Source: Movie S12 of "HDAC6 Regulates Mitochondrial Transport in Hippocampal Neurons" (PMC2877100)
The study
The authors culture rat hippocampal neurons, label their mitochondria with a red fluorescent protein, and film them before and after adding drugs that act on the deacetylase HDAC6 or the kinase GSK3β, to ask whether these enzymes affect mitochondrial transport along axons.

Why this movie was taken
It is the last of three one-hour recordings (before, first hour after, second hour after) for lithium chloride (LiCl), used here as a GSK3β inhibitor. This file covers the second hour after LiCl was added; the dose for this recording is not stated (10 mM in the paper's other LiCl assays). Red is MitoTurboRFP, delivered by lentivirus, marking mitochondria. The paper says a segment of axon was imaged. Single panel, widefield fluorescence, 63× oil objective, one frame every 10 s. The printed clock (h:min:s) runs from 00:00:00 to 00:59:49 and restarts for this recording, so zero is not the moment of drug addition. No scale bar.

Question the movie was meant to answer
During the second hour in LiCl, do mitochondria in the axon move, and if so how many, how far and how fast?

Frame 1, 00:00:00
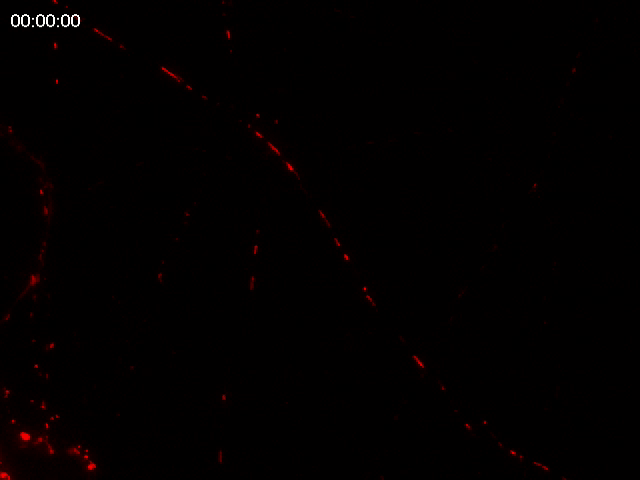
The axon running diagonally across this field supplies itself with mitochondria as separate organelles: MitoTurboRFP marks a single file of short rods and dots lying lengthwise along it, with unlabelled stretches between them. The axon shaft is unlabelled, so its path is inferred from this alignment. Fainter, sparser files mark other neurites, and the crowded bright bodies in the lower left corner probably belong to a cell body or proximal processes, though debris is possible.

In axons generally, microtubules are oriented with plus ends toward the tip. Kinesin-1 carries mitochondria outward and dynein carries them back, both coupled through Miro and TRAK adaptors, while anchors such as syntaphilin hold many stationary where ATP and calcium buffering are needed. GSK3β can phosphorylate kinesin light chains and microtubule-associated proteins, so inhibiting it with lithium could change how many mitochondria move, or their run length and speed. Lithium also has other targets, so an effect would not by itself implicate GSK3β.

The axon has already spent about an hour in LiCl. Its mitochondria remain discrete, many of them elongated, without wholesale swelling or fragmentation. One frame cannot separate docked from travelling mitochondria, and nothing here establishes which end of the axon leads to the soma.

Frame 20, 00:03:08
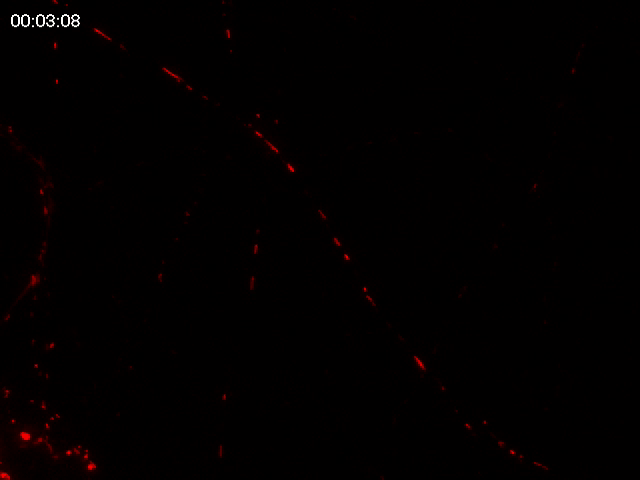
Mitochondrial transport is running in this axon in LiCl, but a small, dim subset does most of the travelling. The bright mitochondria, including the two longest rods and nearly all their neighbours, keep their positions for three minutes, so they are probably anchored or paused.

Between them, faint mitochondria move away from the two longest rods. One leaves the middle cluster and reaches the next rod down by about two minutes. Another, already below that rod at the start, passes several stationary mitochondria and reaches the long rod well beyond them, which now looks slightly longer and brighter. That is roughly eight rod lengths in three minutes (taking the second, longest rod as the unit).

The axon also carries traffic the other way. Near its lower end a small dot separates from the upstream tip of a docked rod at about 01:50 and moves against this stream, passing two stationary bodies by 03:08. Steady drifts in both directions past fixed neighbours fit motor-driven transport on microtubules better than diffusion or bulk flow.

The brief elongations probably reflect overlap, and fusion is not shown. Without the soma's position, kinesin-driven outward travel and dynein-driven return cannot be assigned, and this recording alone cannot show whether lithium changed the traffic.

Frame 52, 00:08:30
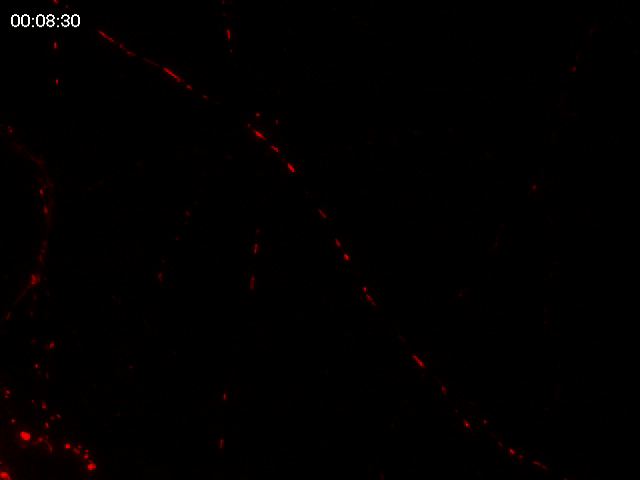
Transport in this axon still falls on a few dim mitochondria, while nearly all the bright ones stay put. A faint mitochondrion just above the pair in the lower half of the axon at 04:00 has passed it by 05:48 and meets the long rod beyond at about 06:38. That is roughly six rod lengths at a nearly even pace, with no obvious stall at its docked neighbours, as expected for a motor-driven run. It goes on to the next small docked body and stalls there around 08:10. Ahead of it, the first traveller continues to the axon's lower end by about 06:00, passing the opposing dot, which reaches a docked rod by 04:30 and overlaps it. The lower axon thus carries both directions on one path.

At the upper end, a slow mitochondrion that had been overlapping the first long rod slides off it after 07:38. A thin, faster one comes in from behind and by 08:30 is already ahead, near the second long rod, so each cargo moves on its own motors.

In the middle cluster, the longer rod shortens from about 06:38 as its neighbour upstream lengthens and brightens. An overlapping mitochondrion probably slid slowly upstream from one to the other, although division of the rod is not excluded.

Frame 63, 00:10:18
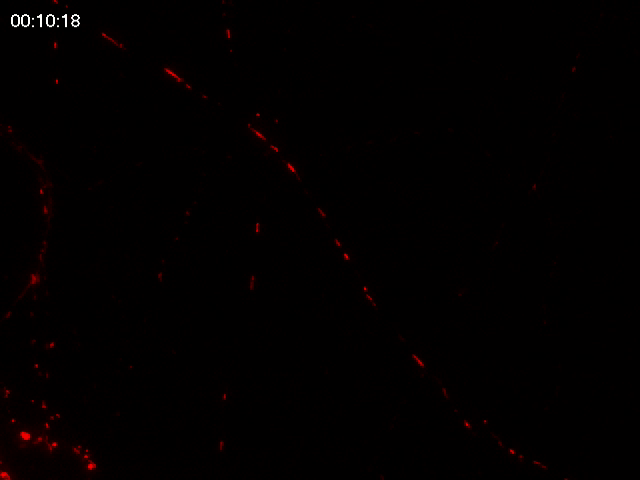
The two mitochondria between the longest rods travel the same way at very different paces. The leader has just overtaken the slower one; it slips past the second long rod, is clear of it by 09:08, and crosses the whole middle cluster to emerge just beyond its last member by 10:18. That is about eight to nine rod lengths in under two minutes at a fairly even pace, so neither docked mitochondria nor a moving one poses much obstacle to a motor-driven run. The overtaken follower creeps on at about a quarter of that pace, slowest from 08:48 to 10:00, when it reaches the second long rod and overlaps it. Cargoes on the same stretch thus differ in pace, probably because they carry different numbers of engaged motors or pause differently.

In a separate neurite below the middle cluster, a rod that held still until 10:00 jumps about one rod length toward the diagonal axon by 10:18, reaching a small neighbour. A stationary mitochondrion can therefore still be mobilised in LiCl, probably by re-engaging a motor or losing a tether.

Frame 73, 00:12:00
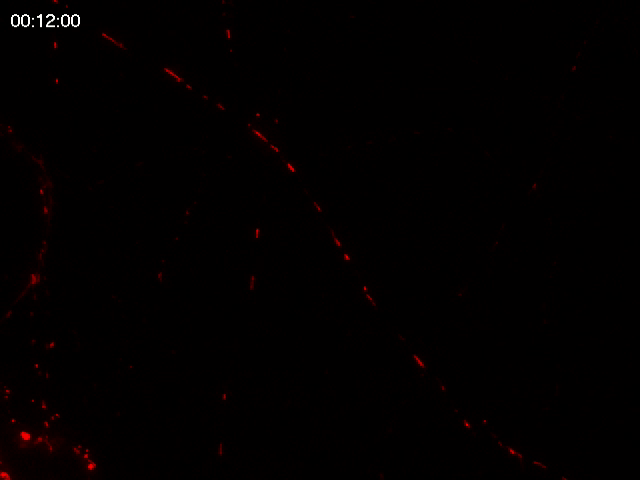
Both travellers in this axon keep going the same way, but the leader has lost pace. After clearing the middle cluster it meets the next docked rod around 11:08, overlaps it, reappears as a faint streak beyond by 11:30, and reaches the upper member of the pair below at 12:00. That is about four rod lengths, roughly half its previous rate, so its motors probably pause or disengage more often here.

As the leader passes, the docked rod seems to shift about a third to half its length the opposite way. This could be a brief tug by an opposing motor, or a second mitochondrion that had overlapped the rod starting upstream; identities blur during overlap.

The follower was only delayed, not docked: it leaves the second long rod, passes two small stationary mitochondria, and stands clear of them by 12:00.

The axon's lower end again carries both directions. The mitochondrion that had stalled there since about 08:10 resumes its run at 10:50, while another comes in from the lower end at about the same time and moves upstream to a docked body by 12:00.

In the separate neurite, the rod that had jumped slips back about half a length by 11:30, so its mobilisation has not become sustained transport.

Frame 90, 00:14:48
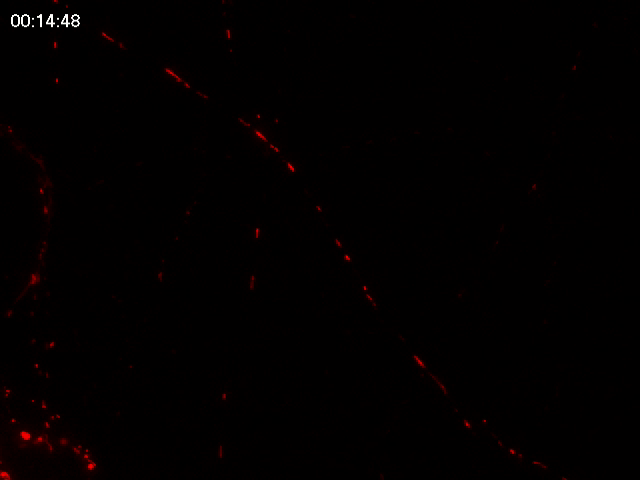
The leader regains pace in this axon, so its slowdown was a pause rather than docking. It clears the pair by 12:30, passes the next two docked mitochondria around 13:18, and stretches out beyond the following long rod by 14:48. That is about eight to nine rod lengths in under three minutes, probably after renewed motor engagement.

Opposite movement is now clear. The docked rod that seemed to shift earlier loses its upstream part around 13:00 to 13:18, leaving a short stationary body. A dot then stands between it and the middle cluster at 13:38, enters the cluster around 14:00, and emerges as a streak upstream of it at 14:48. A mitochondrion had therefore overlapped that rod and now runs the other way, probably on the opposing motor class, crossing the cluster while the follower creeps into it from the other side by 13:48. In the lower axon, the second upstream traveller also keeps coming and is about to meet the leader head-on.

A dim piece at the lower end of the first long rod leaves down the main route after 12:50, passing the second long rod by 14:30. The first rod therefore shortens because an overlapping mitochondrion departs, more likely than because it divides.

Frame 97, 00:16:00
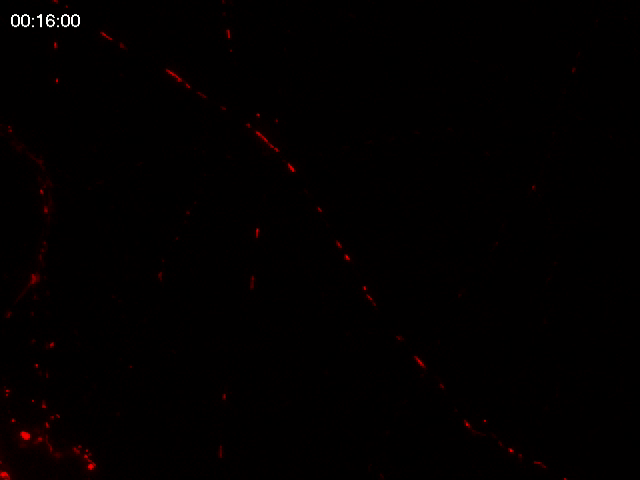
The axon now runs mitochondria both ways on the same path, and they pass one another. In its lower half the leader slides off the small docked mitochondrion, reaches the next docked one and by 16:00 trails past it as a thin streak, about three to four rod lengths in just over a minute. As it does so, an opposing dot crosses it around 15:00 and by 16:00 is past the long rod upstream, about four rod lengths the other way. Both keep their course, so the encounter causes no lasting stall, probably because they run on separate microtubules or with separate motor teams.

The same happens above the middle cluster. The upstream traveller that left the cluster moves farther from it at 15:38 and 16:00, while a dim mitochondrion coming down from the second long rod passes it around 15:20 and stays as a dot just upstream of the cluster. The opposing cargo is slower at the end, probably pausing.

Inside the cluster, the gap between the longer rod and its neighbour closes as the follower creeps in and bridges them; fusion is not shown. The other neurites' mitochondria hold still, including the one that had jumped.

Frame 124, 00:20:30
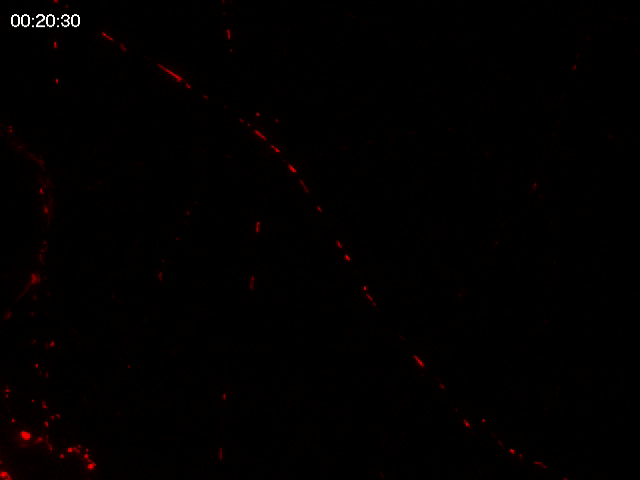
The follower was only held up in the middle cluster, and the axon now moves it on. The material bridging the longer rod and its neighbour shifts into the neighbour by 17:30 and reaches toward the cluster's last member by 19:00. A thin mitochondrion then stands clear beyond that member at 20:30. The gap behind it reopens, which favours overlap over lasting fusion. This passage took over four minutes for roughly three rod lengths, a slow continuous creep rather than a full stop, probably with few engaged motors or some drag from a tether.

The opposing cargo from the lower axon completes a long run: it passes the pair below around 17:20, is a dot beside the small docked mitochondrion at 18:18, and meets the cluster's last member by 19:38. That is about twenty rod lengths since it entered the lower end nine minutes ago. A similar dim dot seems to come out of the cluster's upper end by 20:18, probably the same organelle passing the follower.

Above the cluster, the dot that had come down and waited there is gone after 18:40, and a dim mitochondrion runs upstream from the same place to the second long rod by about 20:30. It may be the same organelle reversing. At that moment a fast newcomer also arrives from the upper end and extends the second long rod.

In the separate neurite, the mobilised rod again shifts about half a length toward the diagonal axon.

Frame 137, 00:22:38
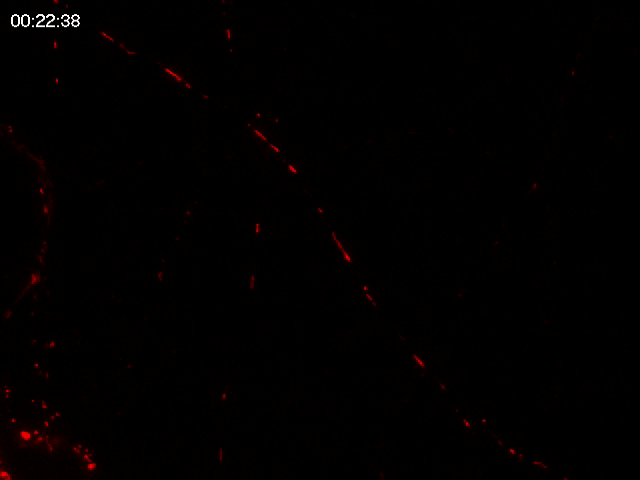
The axon now sends a fast mitochondrion through nearly its whole upper half, probably with motors that stay engaged past the docked organelles. By 20:48 the second long rod has lost its upstream extension and a dim streak stands beyond it. This cargo enters the middle cluster by 21:38, emerges around 22:00, and by 22:38 overlaps the next pair, making it look like one long rod. That is roughly eleven rod lengths in under two minutes, assuming its identity holds through the overlaps.

Ahead of it, the slow follower that had left the cluster moves about four rod lengths and merges with the pair by 22:18, so the fast cargo is catching it up. A third dim mitochondrion follows from 22:00.

Two-way traffic continues. A small mitochondrion leaves the second long rod and creeps about one rod length upstream, joining the dim piece there. Behind it, the dot that came out of the middle cluster runs upstream and reaches the second long rod by about 21:50, crossing the fast cargo on the way. The opposing motor class probably carries both, with frequent pauses near docked organelles.

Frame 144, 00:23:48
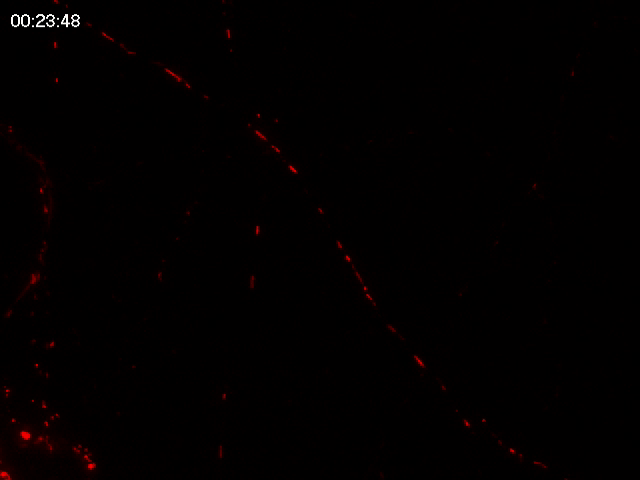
The axon now lets a fast mitochondrion overtake a slow one at the pair, which shows that travellers pause or proceed on their own motors. The long rod seen there resolves into both docked members plus two moving cargoes, favouring overlap over fusion. A dim mitochondrion stretches beyond the lower member at 23:00, passes the next two docked bodies by 23:38 and stands well clear at 23:48, roughly four rod lengths in under a minute. Its pace matches the cargo that came through the upper half, so it is most likely that one.

Behind it, the slow follower lags between the pair and those bodies after 23:30, barely moving. Two separate cargoes had met here; division of one long mitochondrion is unlikely.

The third traveller passes the small docked mitochondrion by 23:18 and reaches the pair's upper member around 23:30, keeping the leader's pace.

Farther upstream, the opposing cargoes leave this stretch. The mitochondrion that had paused between the two longest rods moves off past the first long rod, and is the dim spot just upstream of it at 23:48. A second follows it from the second long rod, about a minute's travel behind.

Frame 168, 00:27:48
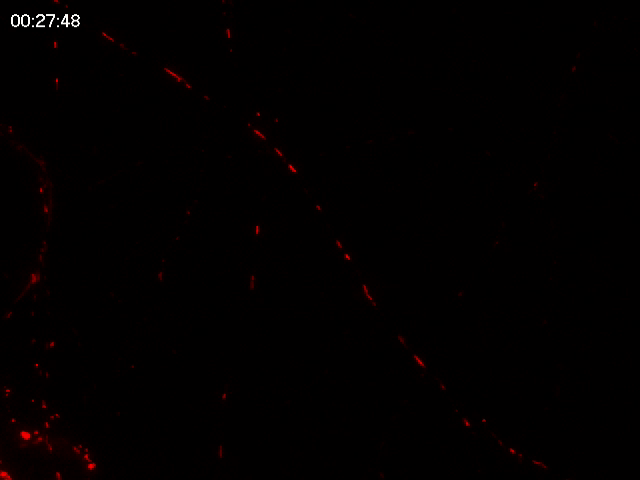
The axon keeps the fast mitochondria moving while the slow one is held up. The leader passes the next long docked rod and stands clear beyond it by 24:30, then overlaps the docked body farther down by 25:08. That is roughly six to seven rod lengths in 80 seconds, so its motors probably stay engaged. It continues past the next docked bodies and nears the axon's lower end by about 26:30. At least one dimmer mitochondrion follows it through the lower half, probably the third traveller, reaching the same docked body by about 26:00.

The slow mitochondrion creeps into the two docked bodies by about 25:08, and they then look like one rod. A dim mitochondrion emerges beyond them from about 26:50 and advances one to two rod lengths by 27:48, probably this cargo after a hold of under two minutes. The docked rod stays continuous, however, so some material may remain there; contact or fusion is possible but not shown.

Upstream, the second opposing mitochondrion leaves past the first long rod by about 24:50. A very faint one then runs down the main route from the second long rod to the pair between about 24:10 and 26:30. In the middle cluster, the longer rod's neighbour sits slightly farther along the main route, a small displacement rather than a run.

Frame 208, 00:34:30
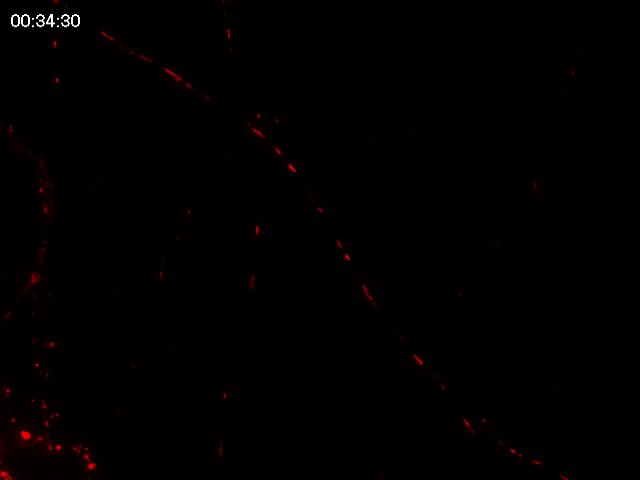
The neurites beside the crowded bodies now host the interval's longest run. A bright, elongated mitochondrion leaves those bodies at about 30:00, enters the curved process by 31:08 and slows near its bend around 32:18. It then leaves the curve for a straight neurite, overlaps a docked dot at 33:18 and is past it at 33:30, leaving the dot unchanged. That is roughly 18 rod lengths in just over three minutes with one brief slowdown, probably under sustained motor pull. Bright mitochondria can therefore travel too. The run would be outward only if the crowd is a soma.

In the diagonal axon, the dim mitochondrion that resumed travel passes the next rod around 29:00 and stops near 29:40 just short of the following one. It creeps onto that rod over the next four minutes and emerges on its far side by 34:30. A small stationary dot where it stopped is gone afterwards, so it may have been carried along.

The upper half stays quiet until about 33:00, when a very faint mitochondrion comes down the main route, reaching the stretch beyond the middle cluster by 34:30. A brighter one enters from the upper end at 33:50 and lies between the two longest rods by 34:30. Traffic thus seems to arrive in bursts. Most docked mitochondria stay put.

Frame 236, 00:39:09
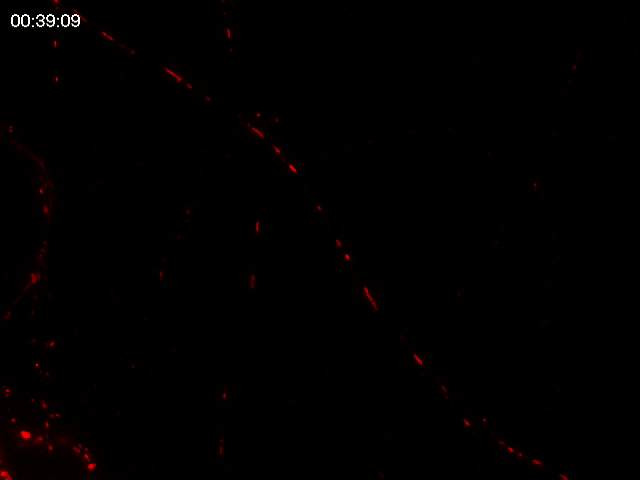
The axon now shows one mitochondrion's run across most of its upper half, followed by a slowdown. The thin mitochondrion that lay between the two longest rods passes the second one by 35:18 and overlaps the longer rod's neighbour in the middle cluster at 36:00. It trails at the small docked mitochondrion below at 36:48 and reaches the next pair by 37:39. Each docked body brightens or lengthens only while it passes, which supports overlap. That is roughly 14 to 16 rod lengths in just over three minutes, probably on persistently engaged motors.

It then slows: the long rod beyond the pair brightens by 38:19 and is still longer and brighter at 39:09. A pause there is likelier than fusion, given earlier passages.

In the lower axon, the slow mitochondrion that had stopped near a docked rod is under way again and covers about four rod lengths to the docked bodies near the lower end by 38:00. Just upstream of those bodies, a dot starts to move the other way around 39:00. Another mitochondrion shows at the axon's upper end by 39:09, direction unresolved.

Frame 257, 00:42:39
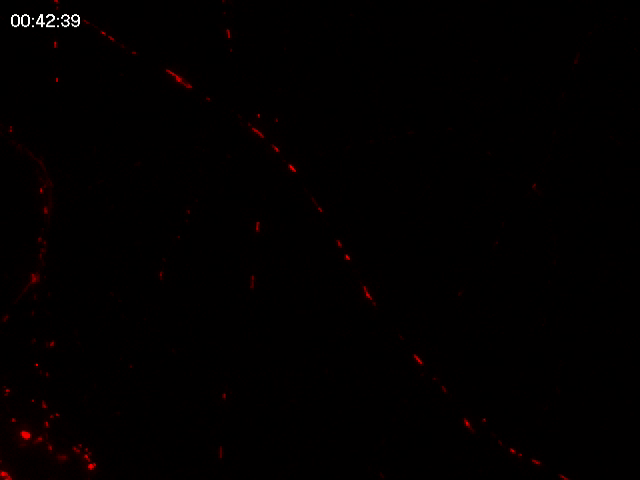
The axon is carrying mitochondria at clearly different speeds and in both directions, probably because each has its own history of motor engagement and pausing. The one overlapping the long rod below the pair was indeed pausing: it leaves as a thin streak by 39:39, reaches the next docked rod at 40:19, emerges at 41:01, passes a dim docked body around 42:01 and overlaps the following one at 42:39. That is roughly eight rod lengths in 3.5 minutes, about half its earlier pace. The docked bodies remain behind it, again favouring overlap over fusion.

Faster travellers follow upstream. A streak just beyond the second long rod at 41:01 probably becomes the one above the small docked mitochondrion by 42:39, about eight rod lengths in under two minutes. Another passes the first long rod by 42:01 and lengthens the second by 42:39.

In the lower half a small dot makes a clear run the opposite way. From near the axon's lower end at 39:09 it passes the last docked rod by 40:40, stands just upstream of it at 41:01, meets the oncoming slow traveller around 41:30, and is beyond the next long rod at 42:20. That is about eight to nine rod lengths in just over three minutes, so the opposing motor class can also sustain a run here.

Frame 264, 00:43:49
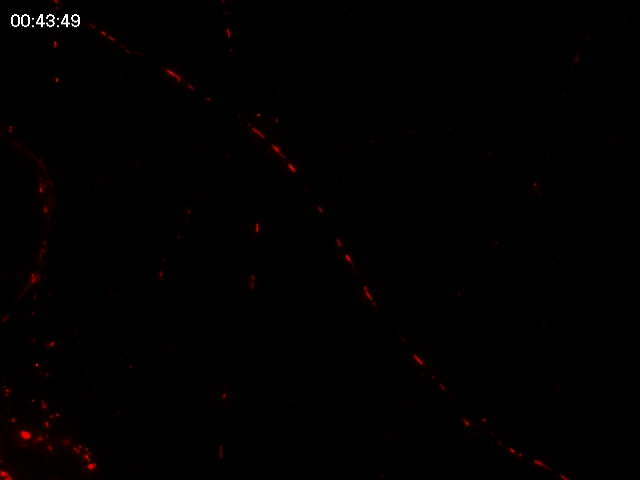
The axon now has three mitochondria travelling along the main route at once, each in a different phase of motor engagement. The one overlapping the second long rod pulls free by 43:01, stretches past the small docked dot by 43:19, slides over the middle cluster's longer rod at 43:39 and lengthens its neighbour by 43:49. That is about six to seven rod lengths in 70 seconds, a pace close to earlier fast runs. The rods it passes return to their former lengths, again favouring overlap over fusion.

The streak ahead covers only about four rod lengths, clearing the small docked mitochondrion and crossing both members of the pair. It has therefore slowed, probably through brief motor detachments. Farther down, the slow traveller leaves its docked body, stands clear at 43:01 and seems to overlap the second body beyond by 43:49, somewhat faster than before.

The opposing dot has moved on from the stretch above the next long rod. What remains there is a dim mitochondrion that has sat at this spot since the start, so it is docked. A streak before the second long rod is probably another arrival.

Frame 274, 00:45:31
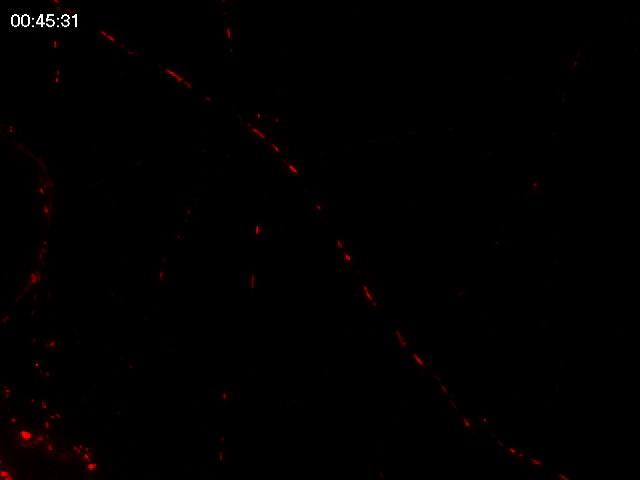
The axon drives both upper travellers along the main route at a quick pace, so the leading one's slowdown was a brief pause, probably ended when its motors re-engaged. This leader leaves the pair, clears the long rod below by 44:19, emerges beyond the next rod around 45:01, and by 45:31 is a streak past the following docked body, some nine to ten rod lengths on. Its follower does better: it leaves the middle cluster by 44:09, bridges the pair at 44:39, overlaps the long rod at 45:01, and reaches the docked dim dot above the next rod by 45:31. That is about twelve rod lengths in 100 seconds.

The pair separates again once the follower passes, favouring overlap over fusion. The gap between the two cargoes has narrowed, so spacing on this axon is not fixed by how cargoes were released.

The slow traveller's docked body looks shorter, so that cargo has probably moved on past the axon's lower end. Near the upper end, a faint mitochondrion may be another arrival.

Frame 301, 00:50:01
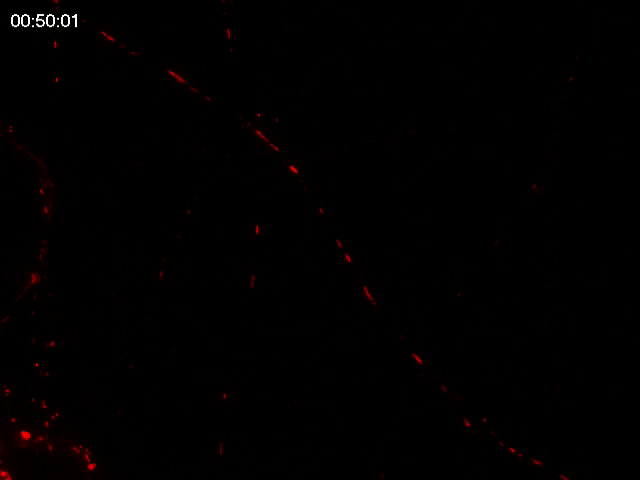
The axon clears its two fast travellers from the lower half and sends fainter ones after them. The leader is ahead of the last docked rod before the lower bend by 46:00. The follower has left the dim dot by 46:19, overlaps that rod around 46:40, and at 47:01 lies just past it, heading for the axon's lower end, which it reaches by 47:40. The dim dot persists behind it.

A third, fainter traveller seems to bridge the pair at 46:19, reach the dim dot by 47:39, and trail past the next docked body later, probably with pauses; its identity is uncertain.

Upstream, the arrival seen near the axon's upper end passes the first long rod, crosses the gap and overlaps the second by 47:30. It waits just beyond that rod until about 48:30, then sets off again, crosses the middle cluster from 49:00 and stands just beyond its last member at 50:01. The wait was therefore a pause, probably a motor detachment, although dim material stays where it waited.

The cluster's gap has narrowed already by 48:40, before this cargo arrives, as the longer rod extends toward its neighbour. The change is thus in the docked rods themselves. The small docked mitochondrion below the cluster hardly moves.

